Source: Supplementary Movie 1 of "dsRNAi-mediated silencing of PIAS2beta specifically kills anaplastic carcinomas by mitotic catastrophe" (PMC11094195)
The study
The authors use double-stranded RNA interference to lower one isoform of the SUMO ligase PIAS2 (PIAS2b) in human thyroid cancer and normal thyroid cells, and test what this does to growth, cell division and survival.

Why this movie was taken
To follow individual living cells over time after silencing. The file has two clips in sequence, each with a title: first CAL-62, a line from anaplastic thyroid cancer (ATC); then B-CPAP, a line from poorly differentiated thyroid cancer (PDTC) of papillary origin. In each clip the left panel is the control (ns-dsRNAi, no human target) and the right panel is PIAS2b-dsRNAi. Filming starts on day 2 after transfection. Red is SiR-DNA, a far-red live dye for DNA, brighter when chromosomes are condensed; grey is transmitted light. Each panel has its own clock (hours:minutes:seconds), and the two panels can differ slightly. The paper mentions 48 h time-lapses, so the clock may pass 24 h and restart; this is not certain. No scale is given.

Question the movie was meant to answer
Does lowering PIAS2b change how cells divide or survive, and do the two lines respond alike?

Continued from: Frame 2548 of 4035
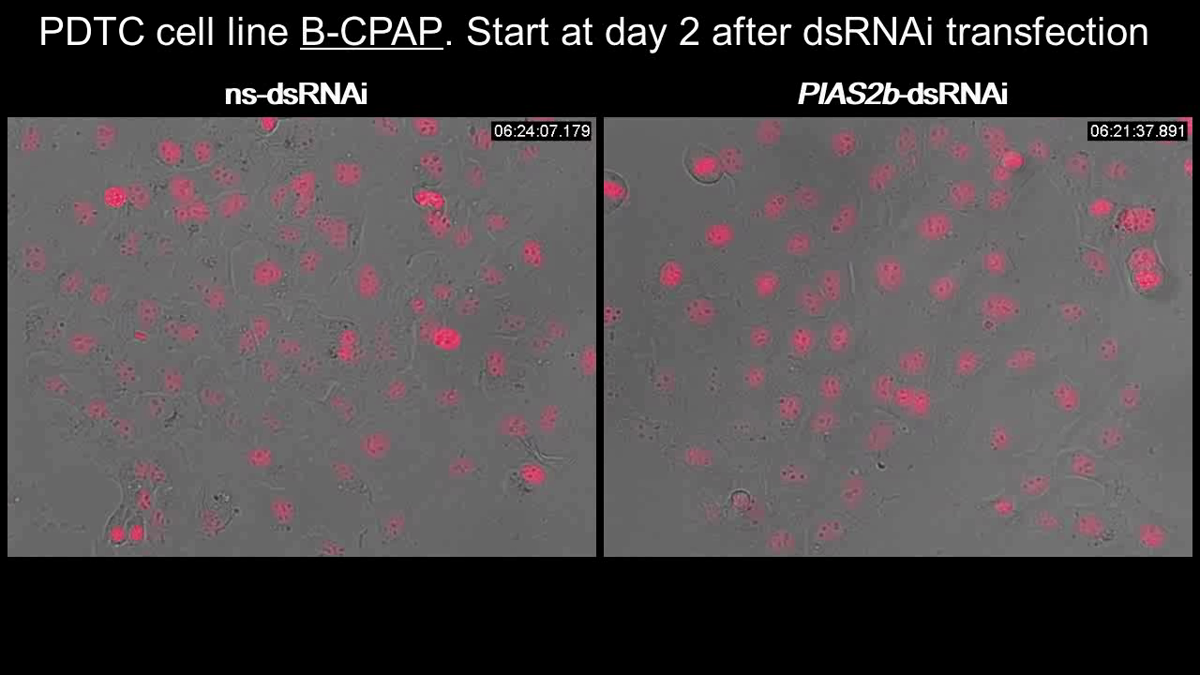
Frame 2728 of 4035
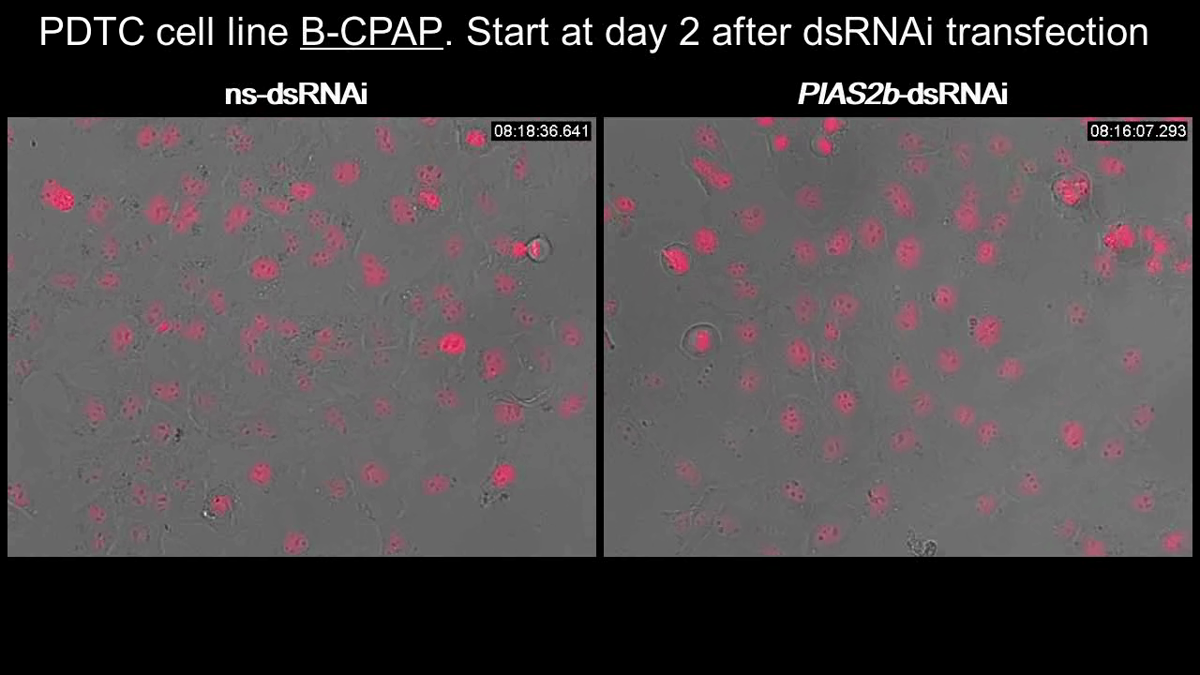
PIAS2b-silenced B-CPAP cells still divide, but several divisions here look slow or faulty. A clean one sets the standard: a cell rounds by 6:40, has a plate by 6:47, is two by 7:06 and has flattened by about 7:50.

One large cell probably divides abnormally. Its big, two-lobed nucleus at 6:21 becomes an SiR-DNA-bright, irregular mass by 6:40, and by 7:37 to 7:57 at least three small, separate nuclei lie in its place. This suggests multipolar mitosis in a polyploid cell, in which extra spindle poles pull the chromosomes more than two ways; overlapping cells or a fragmenting nucleus are alternatives. A nearby cell parts its chromatin by 7:06 and stays a close pair to 7:44, but by 8:16 one rounded cell with coarse, lobed chromatin lies there, so the daughters may have rejoined after incomplete cytokinesis, unless a neighbour overlaps. Another cell rounds by 6:40 and still holds one broad chromatin mass at 8:16, so it is delayed. A fresh rounded cell at 8:16 shows that mitotic entry continues.

Control daughters re-spread from 6:24, and another control cell rounds around 7:59. Cancer lines often carry extra centrosomes, so these events cannot yet be assigned to PIAS2b loss. There is no build-up of dead cells like that in silenced CAL-62.

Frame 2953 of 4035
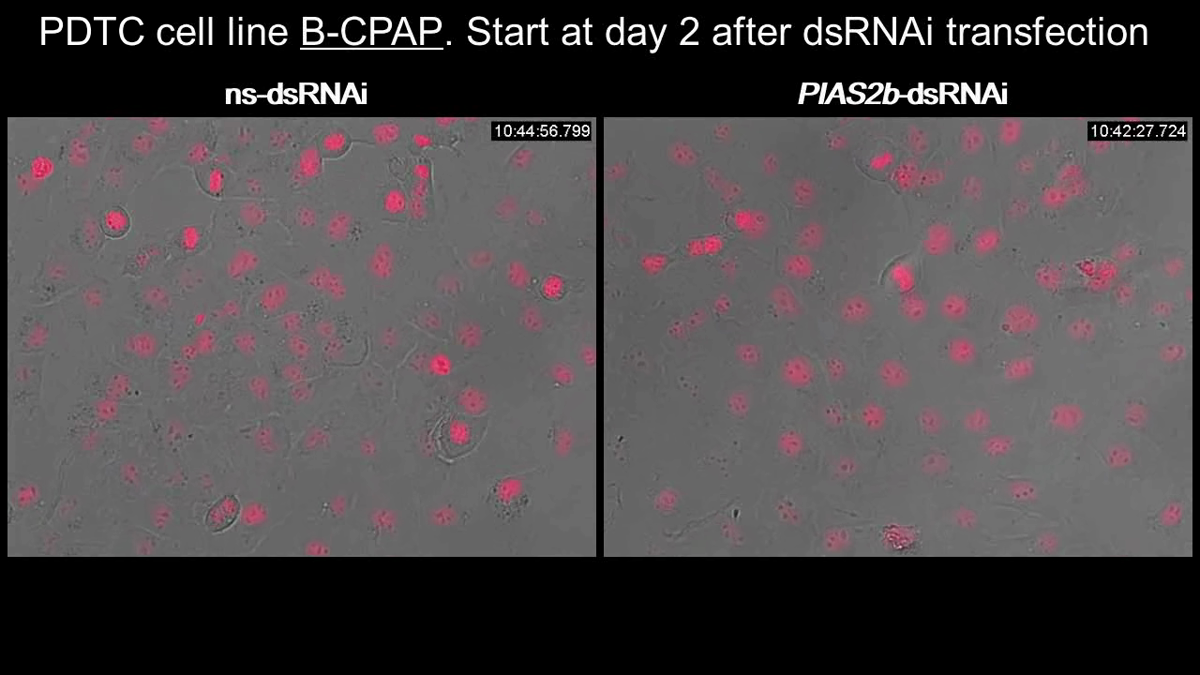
The delayed PIAS2b-silenced B-CPAP cell does divide in the end. Its broad chromatin mass splits at about 9:00, some 2 h 20 min after it rounded. A neighbour then rounds by about 9:30 and splits by 9:57, so the short row of bright bodies is most likely two pairs of daughters rather than dying cells. Another cell, freshly rounded at 8:16, is a pair by 8:28, so quick separation also continues, and a cell flat at 10:10 has rounded with bright chromatin by 10:23.

Other outcomes look less clean. The rounded cell with coarse chromatin at 8:16 re-spreads from 8:28 around one lobed mass, and from 9:57 several overlapping nuclear lobes lie there. This fits a binucleate cell left by daughters that rejoined, though overlapping neighbours would look similar. Close by, a cell with a large nucleus rounds at 8:22, blebs around 9:07, and persists as a granular, bright cluster beside dark debris; it may have failed in division and be dying.

Control cells also divide: one has a plate at 9:03 and is a pair by 9:28. More control than silenced cells are round now, but one moment cannot establish a lower division rate. Silenced losses remain sporadic.

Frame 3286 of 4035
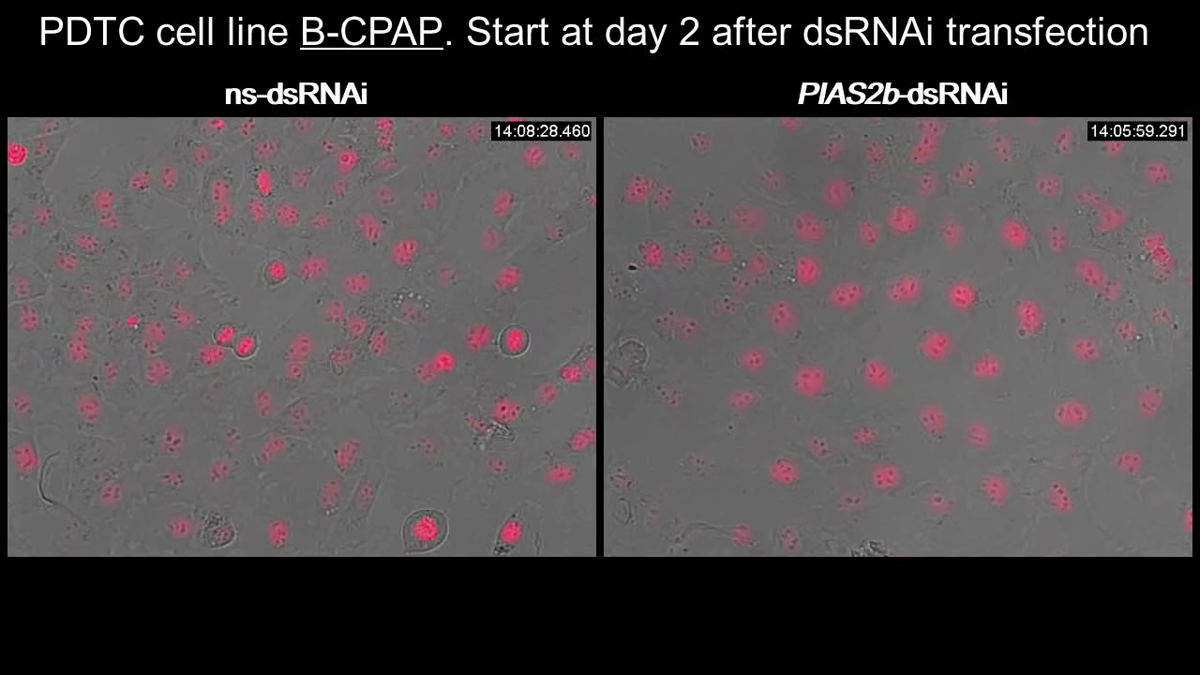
PIAS2b-silenced B-CPAP cells complete the divisions already under way, then the field goes quiet. The cell rounded at 10:42 is a pair by 10:48 with flattening nuclei by 11:52. Near the field's edge, another compacts its chromatin by 11:01, has two separate masses at 11:14 and is two daughters by 11:20. The row of bright bodies dims and flattens, as expected of living daughters, although one small body stays compact. After that, nearly all silenced nuclei stay flat, and I see no clear mitotic figure from 12:24 to 14:05. The silenced field, which rose from an average near 59 nuclei in its first two hours, now holds at about 67 to 69, while the control has climbed from about 67 to 88. Cells entering and leaving blur this, but it suggests fewer successful divisions in silenced cells. A pale, swollen, granular cell without condensed DNA now lies among them, possibly a dying one. Most cells look intact, so this resembles slower cycling more than mass death.

Control cells keep cycling: a bright, flat nucleus at 13:36 is a rounded pair by 14:08. They also suffer losses: a cluster of small, bright DNA bodies among bubbles at 12:58 shrinks to a speck by 13:36, probably apoptosis. Such losses therefore do not require silencing.

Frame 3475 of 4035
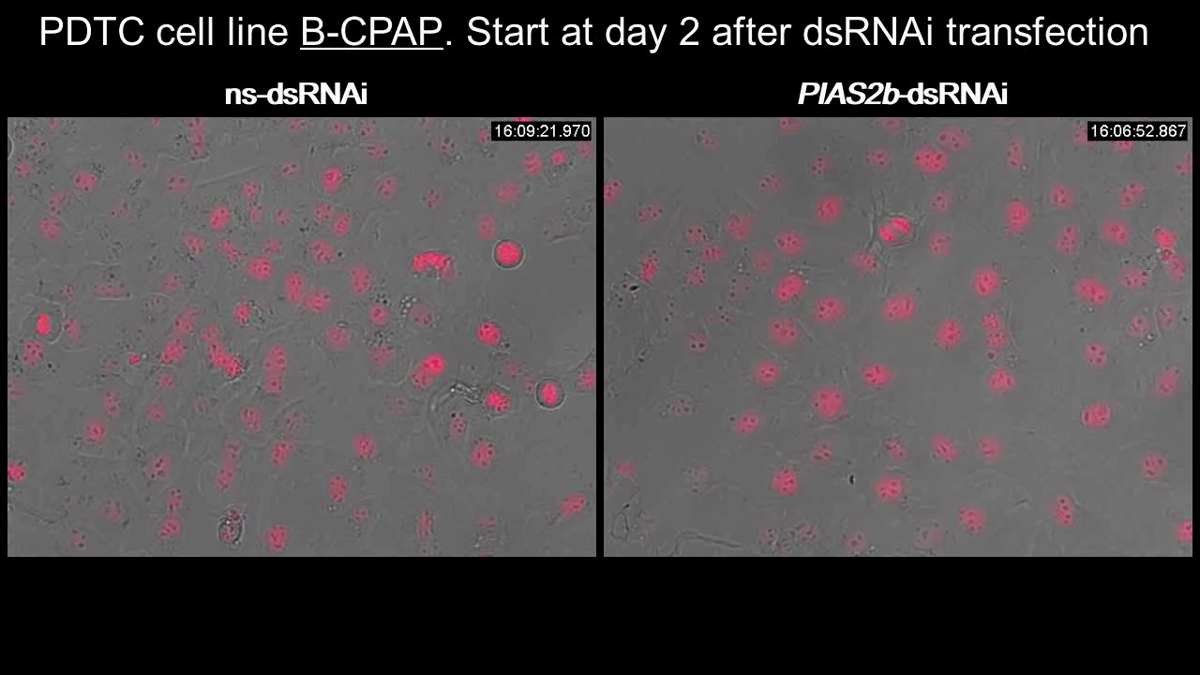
PIAS2b-silenced B-CPAP cells enter division again, so the earlier lull was not a lasting arrest. One cell, flat at 14:05, has compact, SiR-DNA-bright chromatin by 14:31 and is two rounded bodies with separate chromatin by 14:50. Its daughters stay close and partly overlapping, then their nuclei dim and flatten by 15:54, which fits chromatin loosening after mitosis. In a second cell, a large flat nucleus at 15:28 is a compact bright mass by 15:54, and 13 minutes later two parallel chromatin bars lie in a rounded cell, as in anaphase. Spindle assembly and chromosome separation can therefore still proceed on time, although knockdown in each individual cell is unknown.

Control cells turn over more often: a rounded cell at 15:12 is a pair by 15:31, and at least three are round at 16:09. Silencing may still lower mitotic entry, but this needs counting. The swollen silenced cell is gone, probably detached or moved out of view, and no wave of death follows.

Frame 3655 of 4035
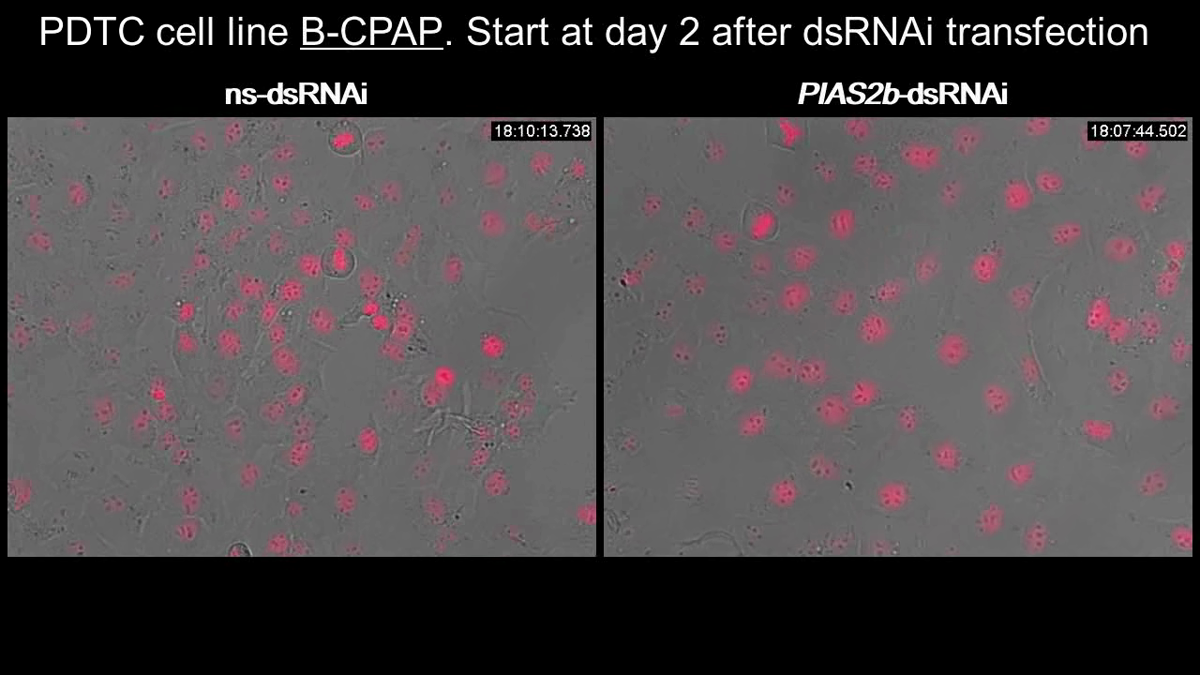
PIAS2b-silenced B-CPAP cells finish mitosis cleanly but still show fewer divisions than control cells here. The anaphase cell from 16:07 is two daughters by 16:19. Both have spread by about 16:51, and their dimming nuclei later show dark spots, probably nucleoli, as expected when chromatin loosens in early interphase. Near the field's edge, a second silenced cell compacts its chromatin by 16:13, parts it at 16:38 and is two daughters by 16:45. The field then stays flat until nuclei brighten at about 17:23 to 17:42. By 18:07 one of these cells has rounded around a bar of chromatin first seen near 17:42, while another at the edge holds a branched chromatin mass, which suggests an abnormal spindle.

Over the same two hours, at least four control cells become close pairs. One goes from a rounded cell with a plate to two daughters within 13 minutes, whereas another, round by 15:37, does not become a pair until about 17:06, so slow mitosis is normal in this line. Silencing may lower mitotic entry, although the denser control offers more dividing cells. No new death is clear in the silenced field, unlike silenced CAL-62 by this time.

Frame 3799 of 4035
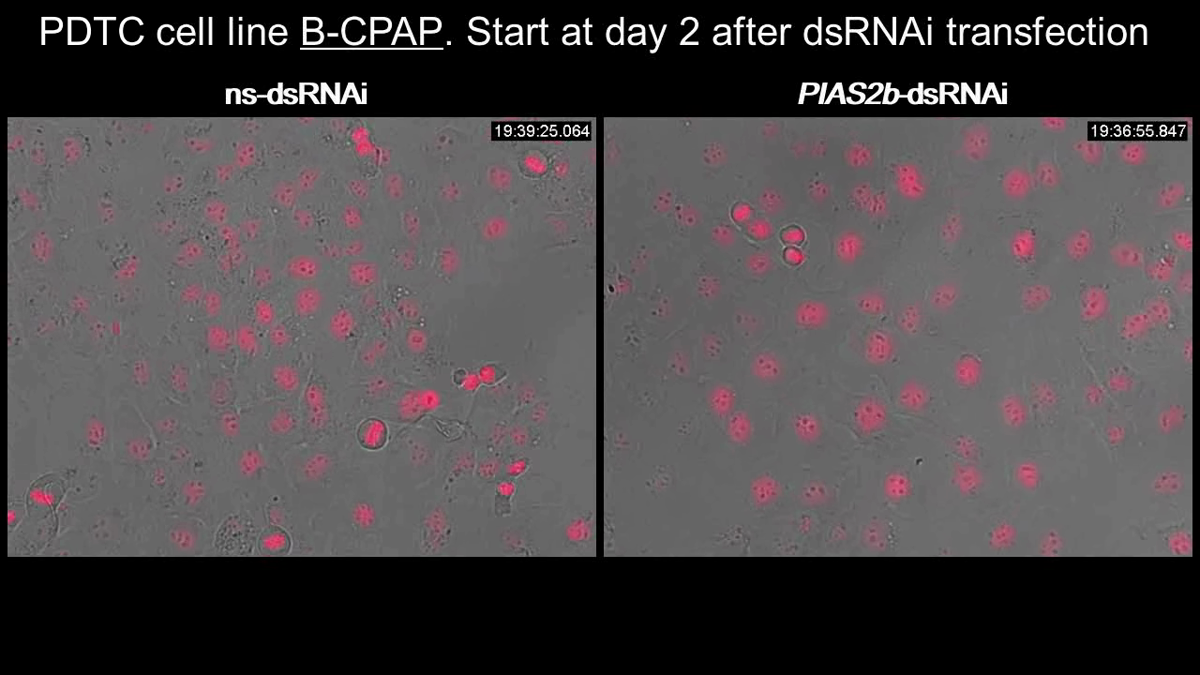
PIAS2b-silenced B-CPAP cells go through a small burst of mitosis, with timing inside the control range. One silenced cell, with compact chromatin in a flat nucleus at 18:07, holds a plate by 18:20 and is a close pair by 18:33. The cell already round at 18:07 keeps a single chromatin mass until 19:05, then parts by 19:17 and is re-spreading by 19:36. Its neighbour forms a plate by 18:52 and divides between 19:17 and 19:36. Control cells also wait: one is round from 18:23 to 19:07 before pairing by 19:20.

At the silenced field's edge, a branched chromatin mass gives way to three small bright bodies within 13 minutes. This fits tripolar mitosis, though fragmentation cannot be excluded. As a second possible case, it makes multipolar spindles worth counting in both cultures.

This burst weakens my suggestion of reduced mitotic entry, although several control cells are still rounded. No clear new death appears among the silenced cells.

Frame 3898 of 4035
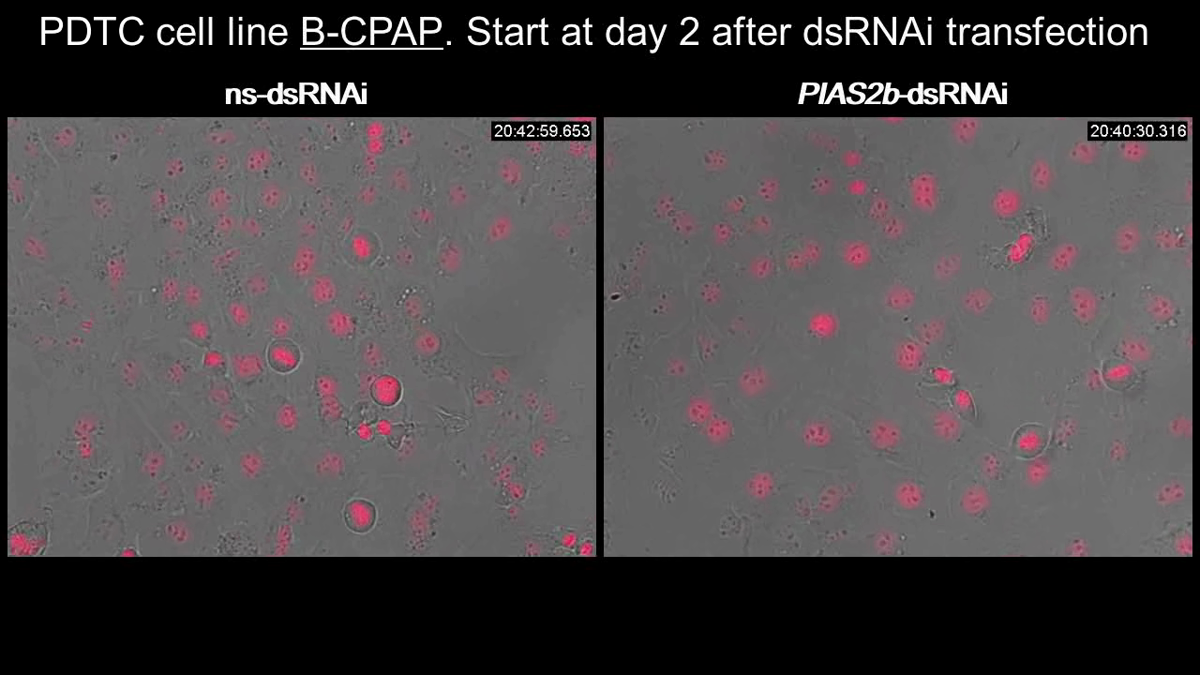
Mitotic entry picks up again in PIAS2b-silenced B-CPAP cells, so the idea that silencing lowers it weakens further. One silenced cell, flat at 19:36, retracts by 19:49, holds a plate by 19:56 and has two chromatin masses by 20:21. Its surface bulges unevenly as it divides, yet the two daughters are elongating by 20:40, so the blebbing was probably a passing effect of cortical contraction at cytokinesis, not death. Another parts its chromatin between 20:21 and 20:34. A third holds a plate from 19:56 to about 20:21 and has two chromatin masses at 20:34 flanked by large blebs; at 20:40 the masses touch and the edge is ragged, so completed separation is uncertain. Two more are rounded now, while the earlier daughters have flattened and dimmed.

Control timing overlaps: one cell rounds and pairs within about 30 minutes, while another stays round from about 18:42 to 20:24 before a pair appears by 20:37. A control cell or clump also holds several bright chromatin masses from 20:11 onward, through multipolar division or fragmentation, so such figures are not peculiar to silencing.

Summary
Cycling cells copy their DNA, round up, align and separate their chromosomes, and re-spread as daughters. SUMO ligases can matter here: human cells lacking a relative, PIASγ, stall in metaphase (PMC1762334). The movie shows no SUMOylation.

In CAL-62, control cells divided repeatedly and formed a nearly continuous layer by 18:18. PIAS2b-silenced cells also divided throughout: at least five times before 7 h, six between 18 and 27 h, and three in the last two hours. Death cancelled this. Two silenced cells collapsed in the first 90 minutes, and compact, SiR-DNA-bright bodies rose from about 6 to 14 by 18 h and 19 by 25 h, against two or fewer in the control. Gaps never refilled.

In B-CPAP, both cultures kept dividing through 20:40, often within 25 to 60 minutes, with occasional delays beyond 90 minutes in both. Nuclei rose from about 67 to 89 in the control but from 59 to about 68 in the silenced field, levelling after about 8 h. Deaths were sporadic in both.

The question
The movie answers partly. The lines clearly differ: silenced CAL-62 survives poorly and fails to expand (frames 991, 1594 and 1909), whereas silenced B-CPAP mostly survives (frames 2305, 3475 and 3898).

Lower PIAS2b does not block mitosis in CAL-62. Some deaths follow it: a cell died four hours after its daughters rejoined (frames 991, 1090), and both daughters of another died an hour after separating (frame 1594). Others collapsed directly from interphase (frames 496, 991). A smaller growth defect in B-CPAP is possible. There is one field per condition, and knockdown is not shown. SiR-DNA plus light can itself cause anaphase bridges and DNA damage in other lines (PMC10509460), and one control CAL-62 pair also merged.

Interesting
1. Death after faulty or apparently complete division in silenced CAL-62 suggests mitotic damage that kills later, rather than simple arrest. Confidence is moderate; two lineages were followed. Test: dye-free histone marker, lineage tracking with a caspase sensor, and blocking mitotic entry to see which deaths persist.

2. Control CAL-62 nuclei were already about 60% as bright as silenced ones at 0:00, and fell to about a third of their own starting level by 18 h, faster than silenced ones. More cells may be sharing the dye, or silenced cells may export less or hold more DNA, for example after G2 delay; focus may contribute. Test: DNA content by flow cytometry, matched density and an efflux inhibitor.

3. Silenced B-CPAP cells showed two possible multipolar divisions (6:21 to 7:57, and 17:42 to 18:14), one possible rejoined pair and a mitosis of about 2 h 20 min. A control figure looked multipolar too. Extra centrosomes, dye toxicity or a mild PIAS2b effect could explain them. Confidence is low. Test: centrosome staining and blinded counts in both cultures.

